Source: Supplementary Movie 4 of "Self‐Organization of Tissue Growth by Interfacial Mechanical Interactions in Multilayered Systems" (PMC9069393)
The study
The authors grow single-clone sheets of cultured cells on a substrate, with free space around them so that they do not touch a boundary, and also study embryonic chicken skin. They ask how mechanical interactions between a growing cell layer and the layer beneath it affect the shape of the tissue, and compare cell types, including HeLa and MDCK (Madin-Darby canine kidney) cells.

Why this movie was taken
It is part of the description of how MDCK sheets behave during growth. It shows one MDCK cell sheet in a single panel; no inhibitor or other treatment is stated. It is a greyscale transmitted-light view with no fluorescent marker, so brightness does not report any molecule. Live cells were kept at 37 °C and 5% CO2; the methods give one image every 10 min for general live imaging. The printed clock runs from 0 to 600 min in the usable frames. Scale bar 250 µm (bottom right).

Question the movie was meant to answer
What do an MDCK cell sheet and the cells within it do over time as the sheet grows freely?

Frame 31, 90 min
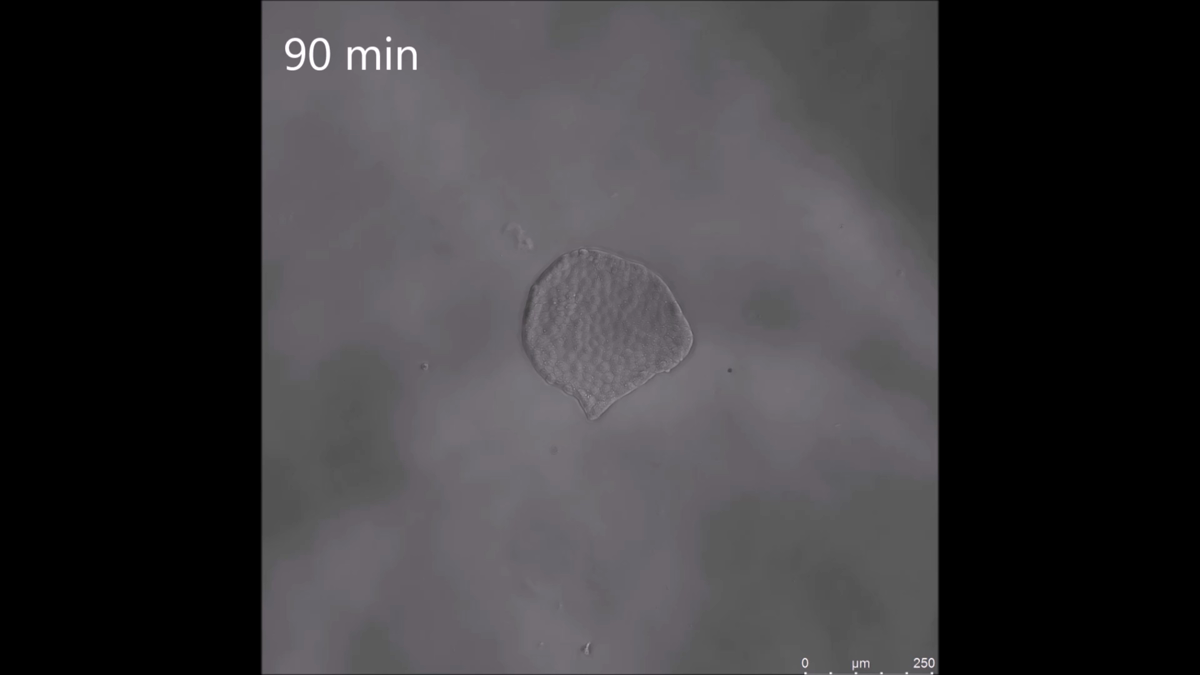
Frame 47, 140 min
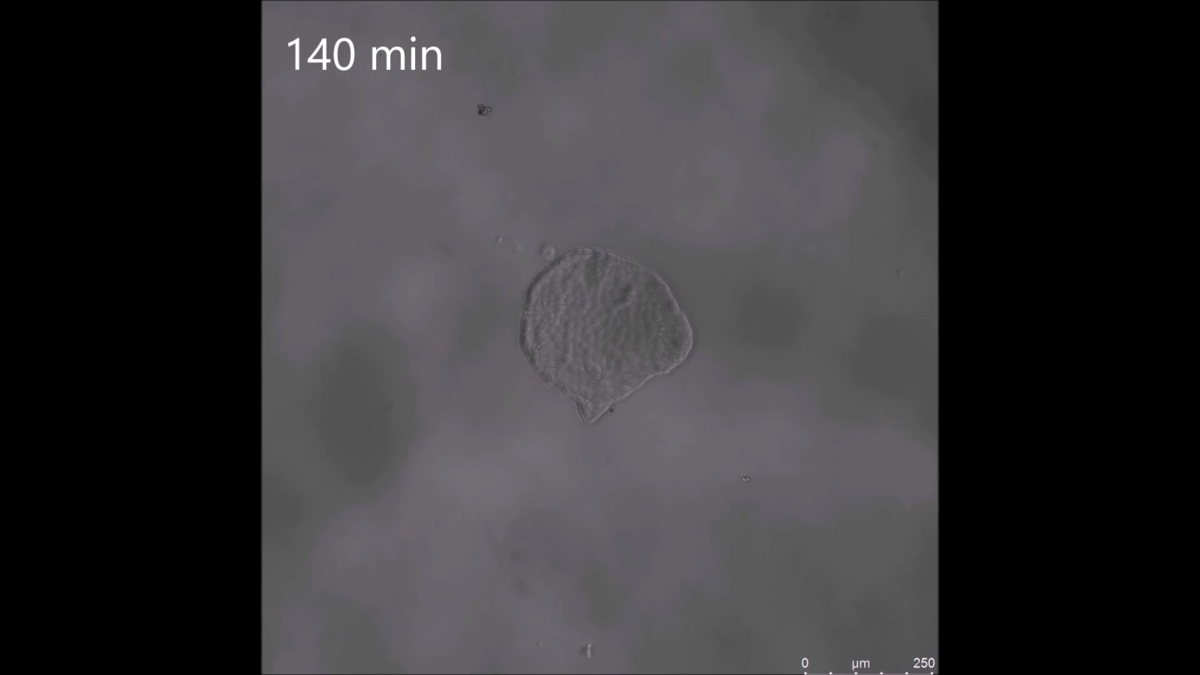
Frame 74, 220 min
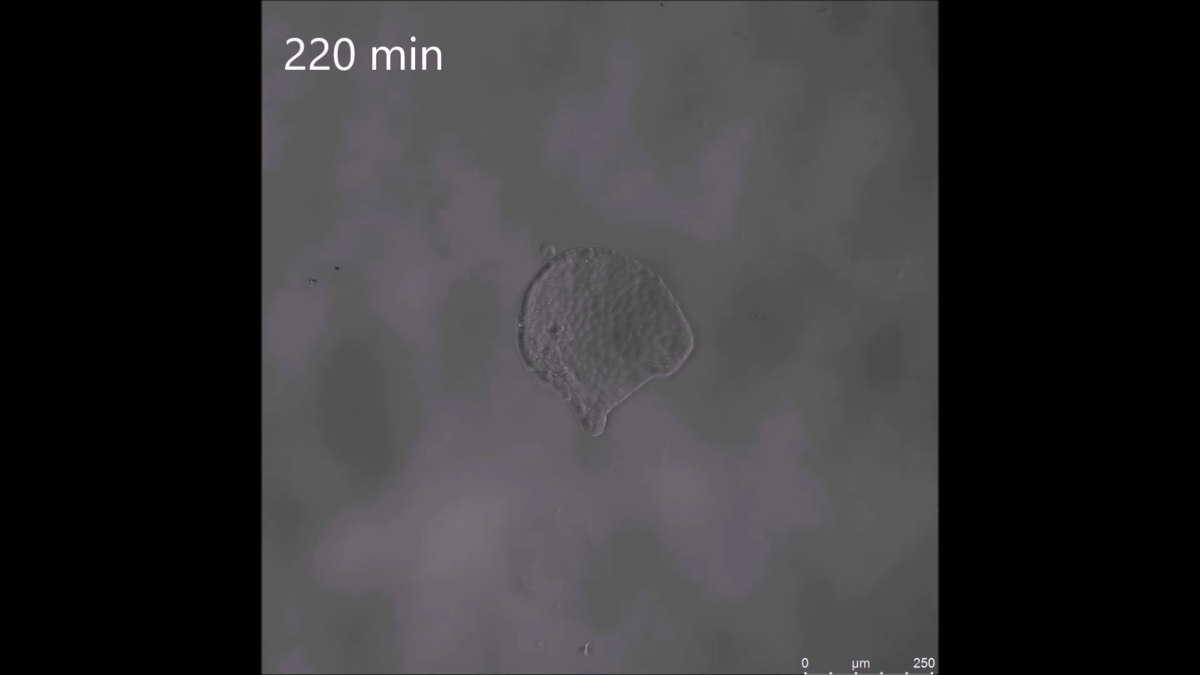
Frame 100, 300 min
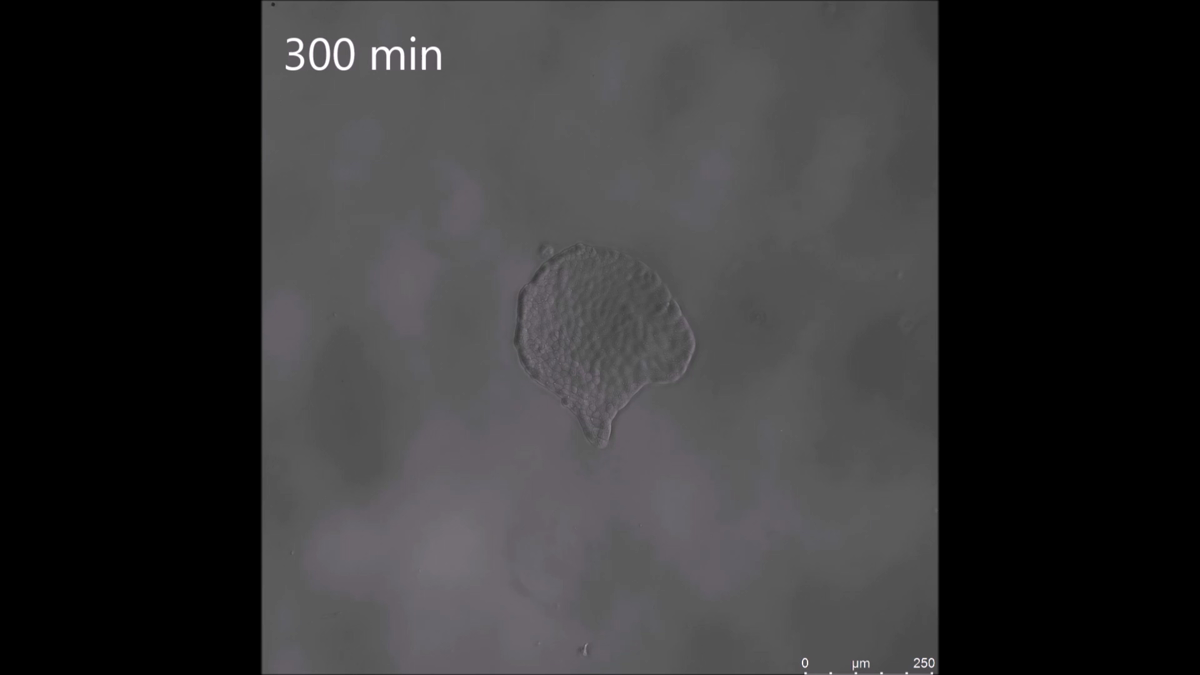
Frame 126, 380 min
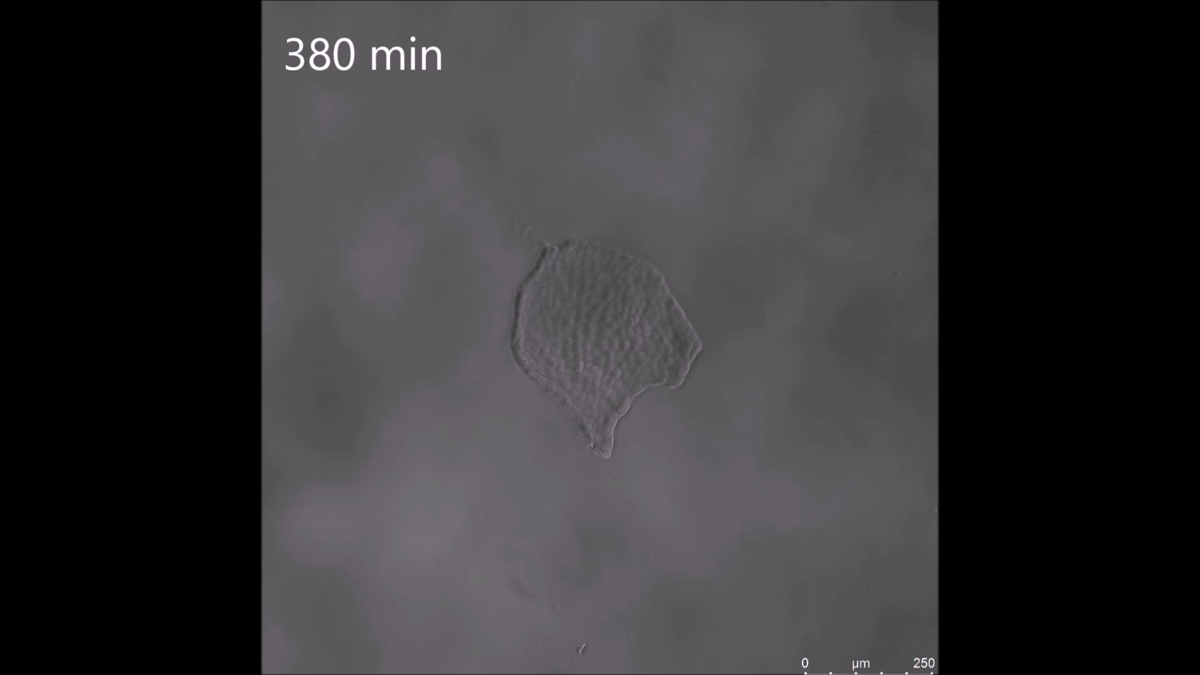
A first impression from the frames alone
The interior of a free colony streams one way, stops, and streams back, like about one cycle of a slow oscillation. Seen: central cells stream together toward the left margin (fastest near 160 min, about 29 µm/h), stop near 265 min, then stream toward the right lobe at up to about 40 µm/h near 390 min. Meanwhile the left and right margins move only a few tens of µm. Established: slow back-and-forth flows occur in confined epithelial sheets, where the walls set the mode. Inference: here nothing confines the colony, so its own slow margin may act as a soft wall, with crowding making cells repolarise. The spacing of the two speed peaks would give a period of roughly 7–8 h, but one cycle does not establish a rhythm. Unexplained: why a free edge reflects the stream instead of moving out with it.

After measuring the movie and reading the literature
Cells slosh across a free kidney-cell sheet
Inside one small unbounded sheet of kidney cells, the central cells streamed to the left for about four hours, stopped, and then streamed to the right for over four hours while the rim moved far less; it happened once in one colony, so neither a rhythm nor a cause is shown.

What cannot be tested comes first. There is one colony, one reversal, and no measure of force or polarity, so the cause is open, and no other movie of this paper shows a whole free MDCK colony.

What is seen is firm. The movie holds 61 distinct images at 10-min spacing. Central cells stream left, peaking at about 33 µm/h near 165 min, halt near 265 min, then stream right at up to 43 µm/h near 385 min. Of seven tracers along one row, five go left and come back, by up to 89 µm; the two nearest the margins do not clearly do so. The rim at the same height moves far less, which also rules out stage drift.

The two halves deform in opposition, by about 0.6 to 0.7 in summed strain along the flow, and this is almost undone on the return. That sum comes from the same velocities, so its extreme at the turning point proves nothing about cause. Texture spacing, which is independent, agrees in direction: the left is tightest at 240 to 300 min. But it changes by only about 20% on the left and 5% on the right, so the crowding may be modest.

The sign change appears on the right first and on the left last. A wave would do this, but so would a standing flow added to slow spreading. The right edge advances 70 to 110 min after the centre turned, which speaks against visible edge advance starting the reversal, although the outermost right cells were already creeping outward.

The rhythm is not supported. The next change, from about 515 min, is a curving turn at full speed, not a stop and bounce, and peaks and zero crossings give different periods. An MDCK interior field in movie 3 also changes sign repeatedly with no rim in view, losing memory within two hours; the untreated field in movie 5 turns without reversing; the HeLa field is nearly still. Reorienting streams are thus ordinary in these fields. What stands out here is the duration and colony-wide extent.

The paper cites this movie for edge migration and shows the outline in Figure S9; Figures 4, 5 and 6 do not plot the reversal. The nearest paper opened describes backward velocity waves in MDCK strips (PMC5990758); a likely closer one on confined sheets could not be opened. I call this a new case of a known kind: one reversal in one free colony. Many free colonies of differing width would be needed to go further.

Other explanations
1. Random or swirling reorientation without any role for the rim (about 0.30). For: movie 3 MDCK interior shifts between about -13 and +10 µm/h, autocorrelation gone by 2 h, no periodic peak; the main movie's second turn is a rotation. Against: here each phase lasts 4 h or more and spans the colony; movie 3 left and right thirds correlate only 0.24.
2. Backward-travelling wave from a free front (about 0.12). For: sign change appears first on the right; the outermost right cells crept rightward before the centre turned. Against: the right edge moved visibly only 70 to 110 min later, the sweep can be imitated by a standing flow plus spreading, and the second change has no such sweep.
3. Colony rotation. Against for 40 to 410 min: fields show a central jet. For after 530 min: curved flow.
4. Drift, focus or splicing (under 0.02): rim nearly still, uniform clock, debris uncorrelated.
5. Push from divisions clustered on one side: not testable at this resolution.

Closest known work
Nearest opened: PMC5990758. MDCK strips with blocked proliferation; velocity waves travel backward from a free front, about 2 h period; density in antiphase; reviews two wave periods in released strips, a modelled period of 6±2 h, and low-frequency radial modes with random rotation reversals in confined circles. Same: hour-scale, tissue-scale velocity change near a free front. Differs: long strip, no reversal in the lab frame.
PMC7498264 (opened): millimetre free MDCK sheets; inward wave at about 90 µm/h, then a vortex; interior decouples from edge.
PMC9943890 (opened): free T84 colonies, rotating clusters up to about 60 µm.
PMC7314837 (opened): confined 1-mm islands; mentions oscillations as known.
PMC6697349, Sustained oscillations of epithelial cell sheets: could not be opened, known by title only, so it may already hold the point.
Left as new: one example of a side-to-side reversal inside a small unconfined colony.

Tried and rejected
Stage drift: debris uncorrelated with flow. Periodicity in another MDCK field: after masking printed red arrows, no repeat peak; arrow residue biases towards zero, and HeLa gave the expected near-still result. Movie 5: small fields, about 7 h. Movies 1 and 2: HeLa height maps of under 2.5 h, not usable. First kymograph averaged over the wrong axis, redone. Late turn as a second bounce: rejected, speed did not fall. Strain extreme at the reversal as evidence of cause: rejected as circular. Right-to-left sweep as a wave: not accepted, a standing flow plus spreading gives the same order.

